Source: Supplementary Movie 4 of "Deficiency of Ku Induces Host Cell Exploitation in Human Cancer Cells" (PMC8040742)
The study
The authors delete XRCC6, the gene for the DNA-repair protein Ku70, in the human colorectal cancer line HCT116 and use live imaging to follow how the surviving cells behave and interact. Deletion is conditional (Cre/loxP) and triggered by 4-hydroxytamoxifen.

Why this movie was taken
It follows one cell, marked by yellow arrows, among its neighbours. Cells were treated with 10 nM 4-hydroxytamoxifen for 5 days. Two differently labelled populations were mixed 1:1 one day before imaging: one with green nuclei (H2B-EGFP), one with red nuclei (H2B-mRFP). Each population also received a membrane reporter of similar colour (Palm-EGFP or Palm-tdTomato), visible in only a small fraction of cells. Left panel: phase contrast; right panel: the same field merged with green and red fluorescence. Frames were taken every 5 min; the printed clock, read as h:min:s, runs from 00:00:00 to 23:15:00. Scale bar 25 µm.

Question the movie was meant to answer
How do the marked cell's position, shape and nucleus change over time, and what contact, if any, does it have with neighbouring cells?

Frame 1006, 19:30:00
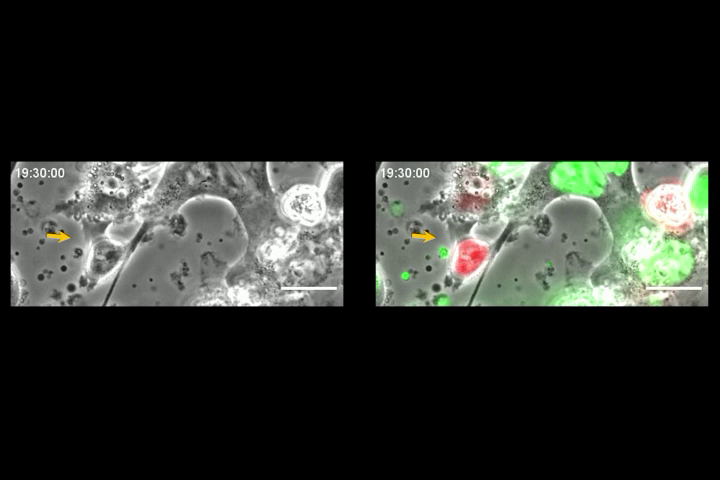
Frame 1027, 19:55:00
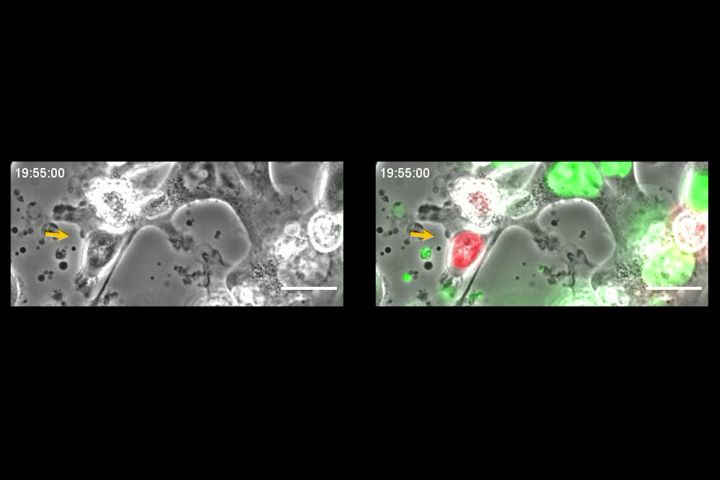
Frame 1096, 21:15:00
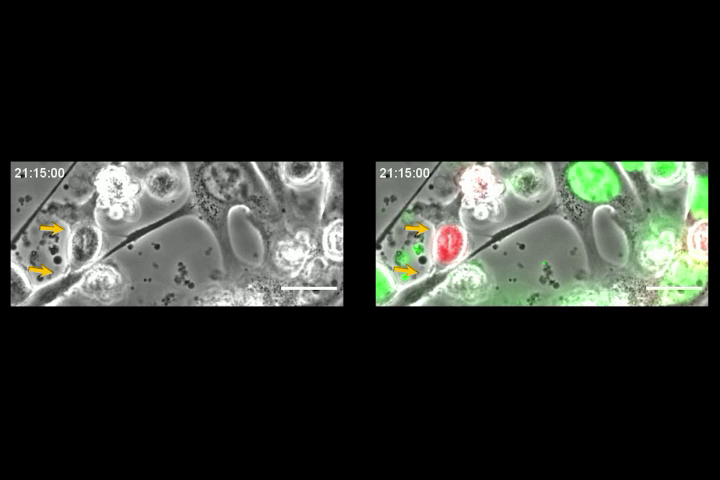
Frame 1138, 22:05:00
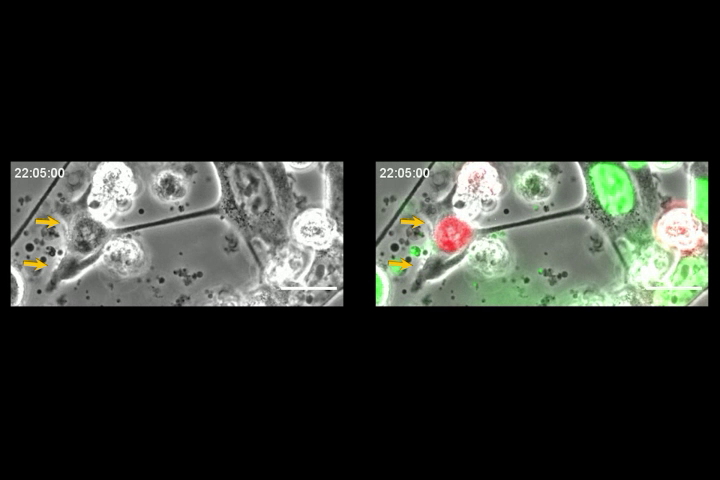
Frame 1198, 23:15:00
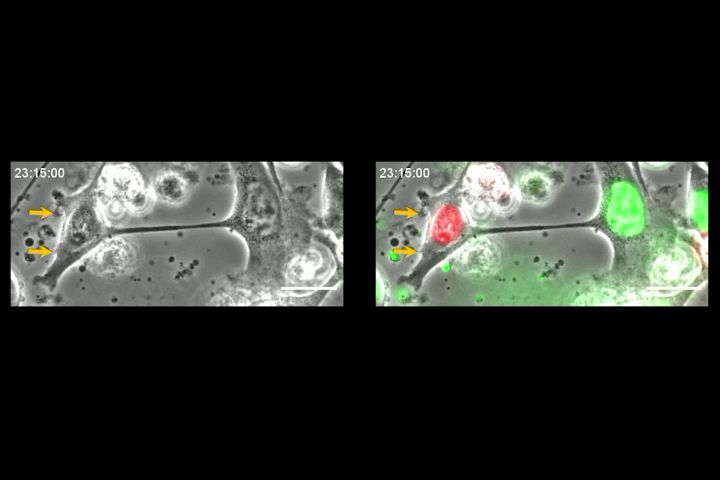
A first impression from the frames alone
A process from outside breaks from its far end and becomes the marked cell's tail: possible capture of another cell's cytoplasm. Seen: a thick, dark, nucleus-free process reaches the marked cell's base by about 21:05. It is still drawn out toward the field edge at 21:55, has a blunt free end at 22:05, and stays with the marked cell to 23:15 as a tail with a splayed foot. No seam is visible at 22:35 or 23:15. Inference: a small cell may acquire a severed piece of another cell's cytoplasm by local fusion or wrapping and then use it as a working protrusion. Tight adhesion of an anucleate fragment would look the same.

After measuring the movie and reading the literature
Small cell appears to gain a neighbour's process
In one event in one film, a nucleus-free cell process sweeps up to a small red-labelled cell, lets go at its far end and then looks like that cell's tail, but no test here can show whether the two really joined or only overlap.

The test that would settle this, a cytoplasmic or membrane marker in the tail, cannot be made on this film, because neither the tail nor its neighbours carries visible label there. What follows concerns one event, in one cell, in one movie.

The event is real. Between 20:50 and 20:55 a thick, nucleus-free process enters at the lower-left field edge and sweeps sideways to the base of the small red-nucleus cell. At 21:55 it is still stretched to the edge; one image later it is a blunt stump that has recoiled toward the cell. It then re-spreads and keeps a ruffling foot until 23:15. Release is thus one image earlier than the first reader wrote. The far end lies outside the field, so letting go and breaking cannot be distinguished.

Did the two join? I measured the brightest point on the darkest path from tail to nucleus. It falls to 102-120 in all 6 images sampled from 22:15 on, below background. Nine of 10 valid controls, from a nucleus to its own cell's process, gave 90-136. The marked cell against a neighbour's process gave 174-252 in 8 of 8 placements, though it was then rounded and haloed. So the first reader was right that no seam shows at the tail's base, and this result goes against my first reading, that the tail belongs to the green neighbour. It is not proof of fusion. Among 50 pairings of a red nucleus with a nearby green one, 4 were as low as the tail, without lasting union. A cell that flattens loses its halo, and a bright ridge remains higher up, under the body.

The link to the green neighbour's tether is weaker than it looks by eye: its barrier was 138-218, low in only 4 of 9 images. That neighbour's earlier fibre was also thinner and steeper than the process.

I still find contact or overlap without shared cytoplasm somewhat more likely (about half) than fusion or the cell's own spreading (about a quarter each). Owner, fusion and severing are untested.

The claim is not new. The caption says this cell 'adopted cytoplasm from two neighboring cells', the text calls the finding surprising, and an arrow marks the spot. The only figure of this movie stops at 13:30. Uptake of labelled cytoplasm through projections is known in other cancer cells. No similar retention was seen in stills of three other movies. The film is compatible with adoption of cytoplasm but does not establish it.

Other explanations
1. Capture by local fusion, the authors' 'cytoplasm adoption' (about 25%). For: the tail-to-nucleus barrier falls from 142-164 to 102-120 and stays there in 6 of 6 images; the tail is kept for 75 min. Against: no cytoplasmic marker; a rounded cell that flattens also loses its halo; 4 of 50 contact pairs were as low, and that red cell later lay apart from its green neighbour.

2. The marked cell's own spreading, over or along the process, so that the final tail is largely its own (about 25%). For: it had its own foot filopodia at that spot before arrival (frames 1053-1073); the body changes from oval to triangular; the same barrier values fit. Against: the stump at 22:00 is plainly the remainder of the incoming process.

3. Frame splice, drift or display artefact as the source of the event (<1%). Against: multi-image persistence and frame differences. Phase halo does limit any seam reading.

Within the best explanation, the owner may be the green-nucleus neighbour or an unseen lower-left cell; the film does not separate these.

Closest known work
Nearest: PMC8040742 (opened by keyword passages). Same event, same movie, called cytoplasm adoption. Left as new here: only the timing of the far-end release and the measured fading of the gap.

PMC6837525 (opened by keyword passages): cell-projection pumping; cancer cells take up labelled fibroblast cytoplasm and change size and shape. Differs: labelled cargo, filopodium-sized projections, no retained thick process.

Openings only, not read further: PMC9316567 and PMC4076326 (projection pumping, cellular sipping); PMC11799389 (trogocytosis); PMC12376581 and PMC11042361 (nuclei-free fragments shed by tumour cells).

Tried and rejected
- First minimum-cost path ran round the black border; discarded.
- Wide-corridor barrier suggested equal links to tether and nucleus; with a narrower corridor and controls the nucleus link is clearly lower from 22:15, so the 'equal' claim is withdrawn.
- Two control cells (frames 631, 685; four placements) failed because the endpoint fell in halo or debris; replacing the endpoints did not rescue them.
- Fibre tracker unreliable before frame 961 and at 983.
- Owner by fluorescence: no label above background.
- Does the recoil pull the marked nucleus? The nucleus moved about 4 px between 21:55 and 22:00 against about 12 px for the tail; this cannot tell adhesion from continuity.

